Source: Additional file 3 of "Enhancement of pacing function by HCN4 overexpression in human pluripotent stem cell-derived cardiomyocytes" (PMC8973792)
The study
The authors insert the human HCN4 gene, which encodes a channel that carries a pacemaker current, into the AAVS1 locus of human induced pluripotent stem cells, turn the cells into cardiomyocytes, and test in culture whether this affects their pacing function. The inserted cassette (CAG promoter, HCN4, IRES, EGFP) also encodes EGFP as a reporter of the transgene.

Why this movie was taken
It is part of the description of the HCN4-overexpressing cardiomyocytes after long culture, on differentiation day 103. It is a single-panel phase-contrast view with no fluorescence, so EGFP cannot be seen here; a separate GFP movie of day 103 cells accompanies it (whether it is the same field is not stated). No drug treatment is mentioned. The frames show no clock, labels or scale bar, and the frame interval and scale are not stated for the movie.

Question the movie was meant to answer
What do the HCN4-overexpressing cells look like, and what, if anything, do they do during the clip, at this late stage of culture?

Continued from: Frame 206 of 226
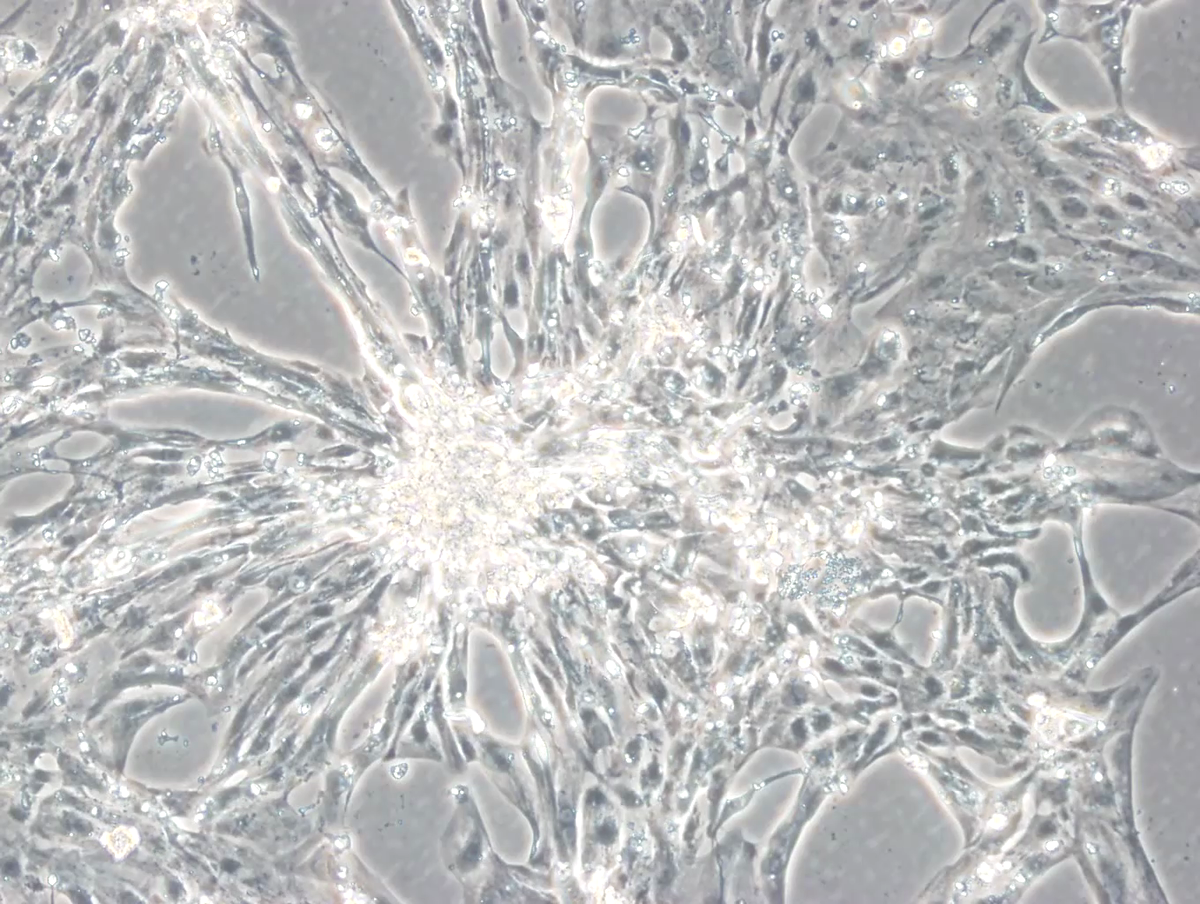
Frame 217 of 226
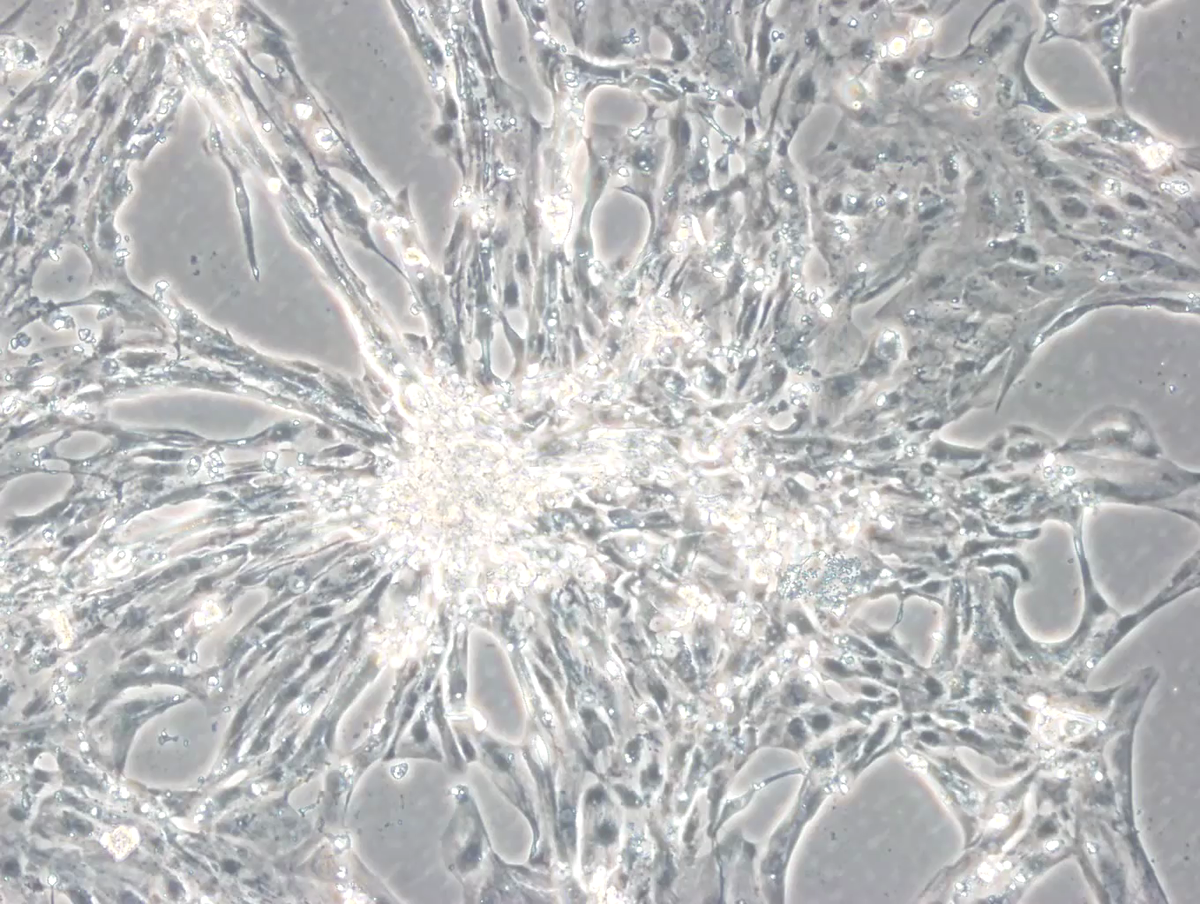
The beat is part-way through relaxation. The picture holds steady to frame 212; at frame 213 the right-flank bundle has crossed its resting place and is being drawn slightly the other way, the left strands have begun to ease, and the tissue at the top right is still fully displaced. Nothing further moves up to frame 217, when overall displacement is still about four-fifths of the peak.

This is the slow first part of release, in which groups that relax late keep the network stretched. The crossing of the right-flank bundle shows passive stretch by still-contracted neighbours, so shortening and lengthening coexist in the same tissue. Such spread could arise from differences in action-potential duration or calcium handling between myocytes after long culture, or from unequal loading by attached non-myocytes. Phase contrast cannot tell these apart.

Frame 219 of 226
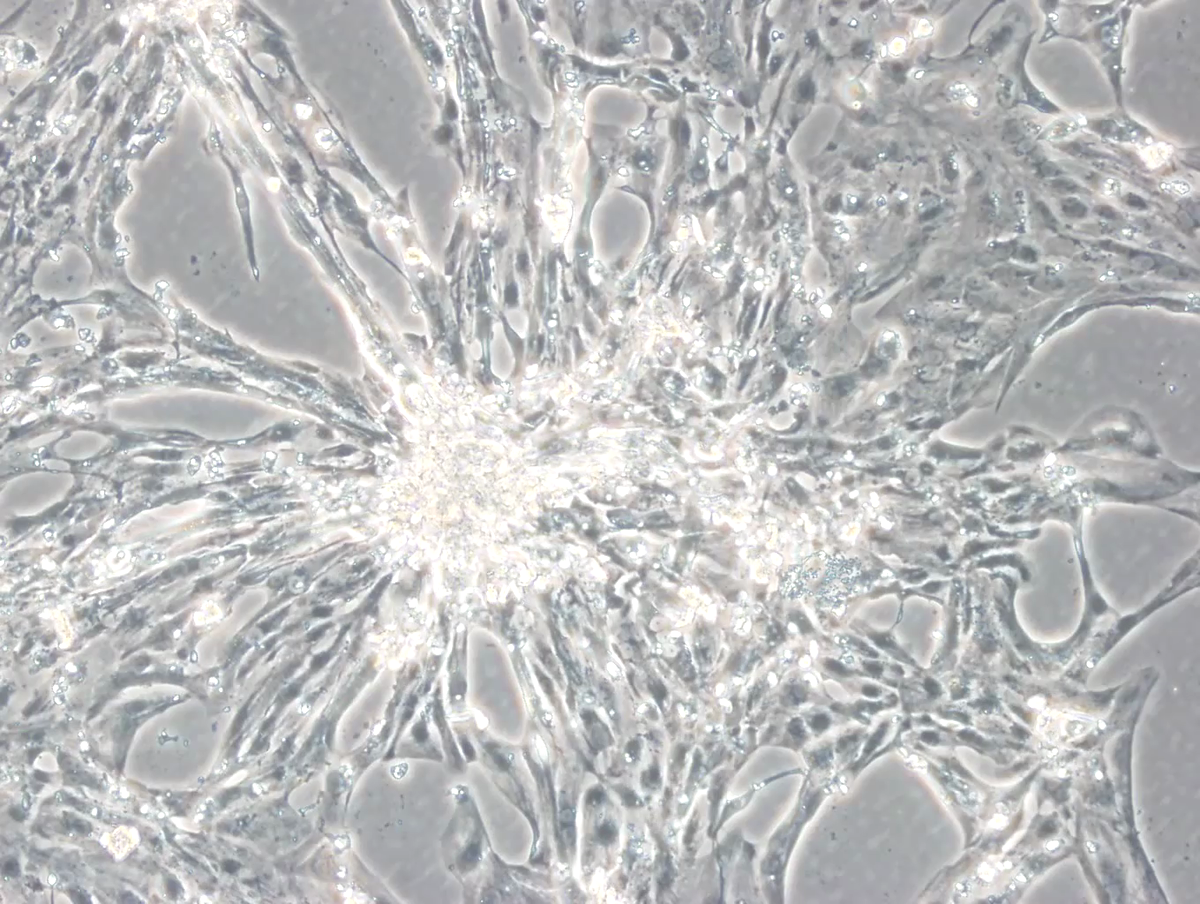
The network takes its larger relaxation step here. It is unchanged from frame 217 to 218, and at frame 219 the strands left of the mound return almost to rest, the tissue at the top and the lower-right knot slide back, and overall displacement falls from about four-fifths to under half of its peak.

The late groups have now let go, so the strands recoil together. Cross-bridges detach as calcium falls, and the stretched matrix and adhesions pull the cells back to length. The mound and the right-flank bundle, which relaxed earlier, are the parts still slightly beyond their resting place, held by the last of the neighbours' pull. Although these frames are consecutive, the picture was renewed only once, so the true duration of the recoil is not resolved.

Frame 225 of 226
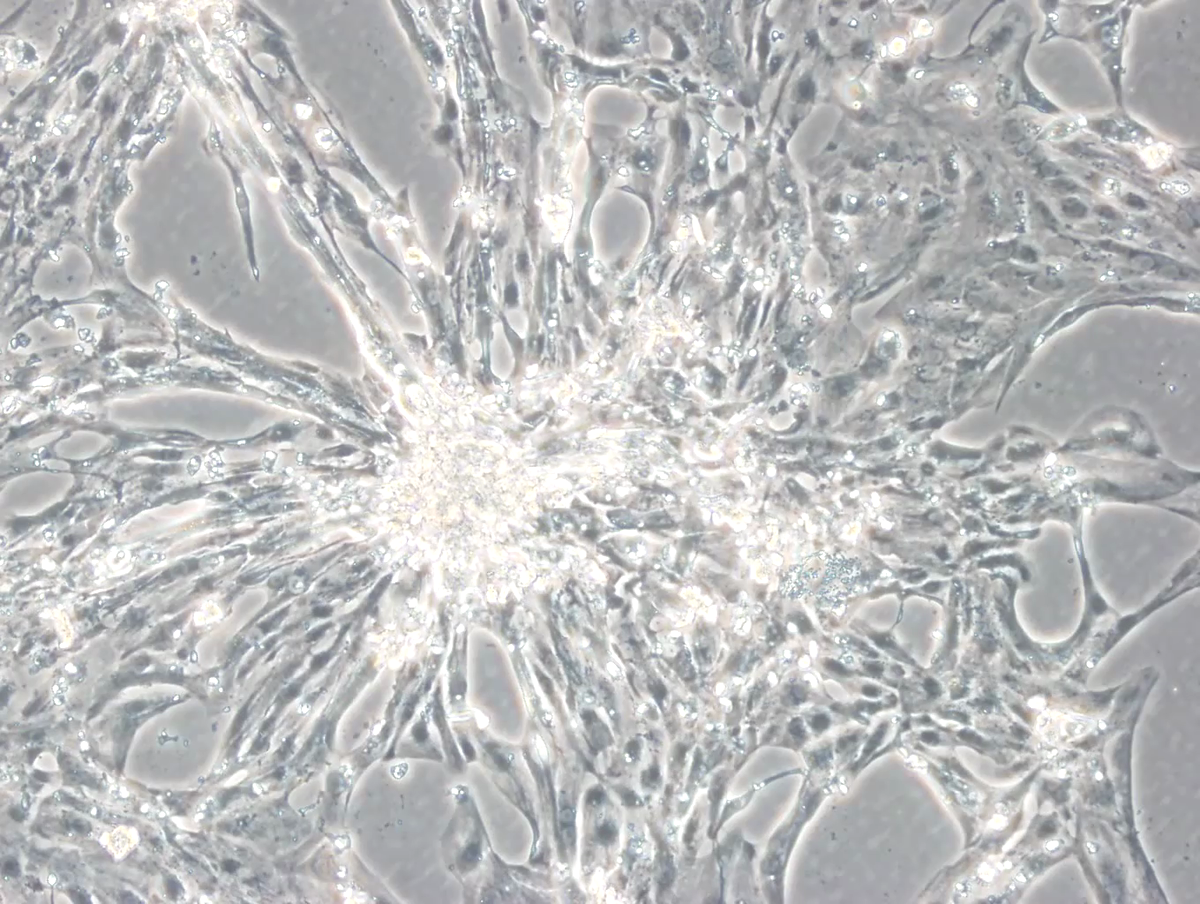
The network completes its relaxation and ends the clip at rest. By frame 225 the mound, the right-flank bundle and the left strands have all returned to the positions they held in earlier pauses, with no net drift or loss of attachment.

Over the clip this day-103 culture has shown four contractions from onset, at frames 46, 97, 148 and 200, after the tail of one already under way at the start. They are regular, involve most of the network and repeat the same regional order. The myocytes are therefore excitable, coupled and contractile after long culture. In other hiPSC-derived pacemaker-type cells, the pacemaker current activates more slowly and at more negative potentials after day 30, and beating slows (PMC8245366). A transgene that keeps HCN4 expressed might offset that, but the beating here does not show that HCN4 drives it. An HCN blocker, voltage recording and age-matched unedited cells would be needed.

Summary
By day 103 these HCN4-transgenic, iPSC-derived cells form an anchored network, with elongated cells and bundles converging on a thick central mound and smooth, concave gaps between them (frame 1). The network beats. The clip opens during a contraction that is relaxing by frames 2–20, and full contractions then appear at frames 46, 97, 148 and 200, about 51 frames apart. Each is small, at most about 0.3% of the field width, but involves most of the tissue: left and upper-left strands are drawn toward the mound, while a bundle on its right flank is pulled outward. Specks in the cell-free gaps stay still.

Each beat relaxes over roughly 25 frames, slowly and then faster, and is followed by about 20 frames of near-stillness. The early pullers let go while others are still shortening, and the order repeats in every beat. In the pause HCN4 current should help carry pacemaking cells to threshold; calcium release then shortens the cells and gap junctions presumably spread the excitation. Neither voltage nor calcium is reported here. The frame interval is not stated and the picture is renewed only about every six or seven frames, so the rhythm is given in frames and the rise of each beat is not resolved.

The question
The movie answers it. The culture is a dense, attached network radiating from a multilayered mound, and it contracts repeatedly and regularly throughout the clip, with no drug mentioned. If the clip plays in real time at 30 frames per second, which is not stated, the rate would be about 35 beats per minute. The movie does not show that HCN4 causes the beating, because hiPSC-derived cardiomyocytes often beat spontaneously without it (PMC10751953), and there is no channel block or control of the same age. The companion day-103 EGFP clip matches this field in shape, and the strands and mound carry the reporter and move at the same interval of about 51 frames. The transgene cassette is therefore still expressed at this age, although AAVS1 transgenes can be silenced during cardiomyocyte differentiation (PMC7401084). On day 27, the paper's single clips repeat about every 35 frames for HCN4 cells and 96 frames for non-overexpressing cells; that fits faster pacing with HCN4 only if both were recorded at the same rate.

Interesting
First, in the two partial views of a starting beat (frames 142–147 and 193–199), the mound's right flank, the bundles from it and some strands have moved while several outlying groups have not. This could mean that excitation starts there, or that those cells shorten faster or against less load. My confidence is low, since the pattern is patchy. Fast voltage or calcium mapping of the whole field would test it.

Second, neighbouring groups relax out of step, so the right-flank bundle is stretched past its resting place near the end of each beat. I am confident of the movement but not of its cause. Optical action potentials alongside motion tracking, and cutting one strand, would separate electrical from mechanical delay.

Third, the flat sheet at the upper right moves well under half as much as the average, and it carries little EGFP in the companion clip; across the field, brighter areas tend to move more. The sheet may hold non-myocytes or cells that have silenced the transgene, and thickness could also raise both signals. Staining for troponin T, vimentin, connexin 43 and HCN4 would tell.

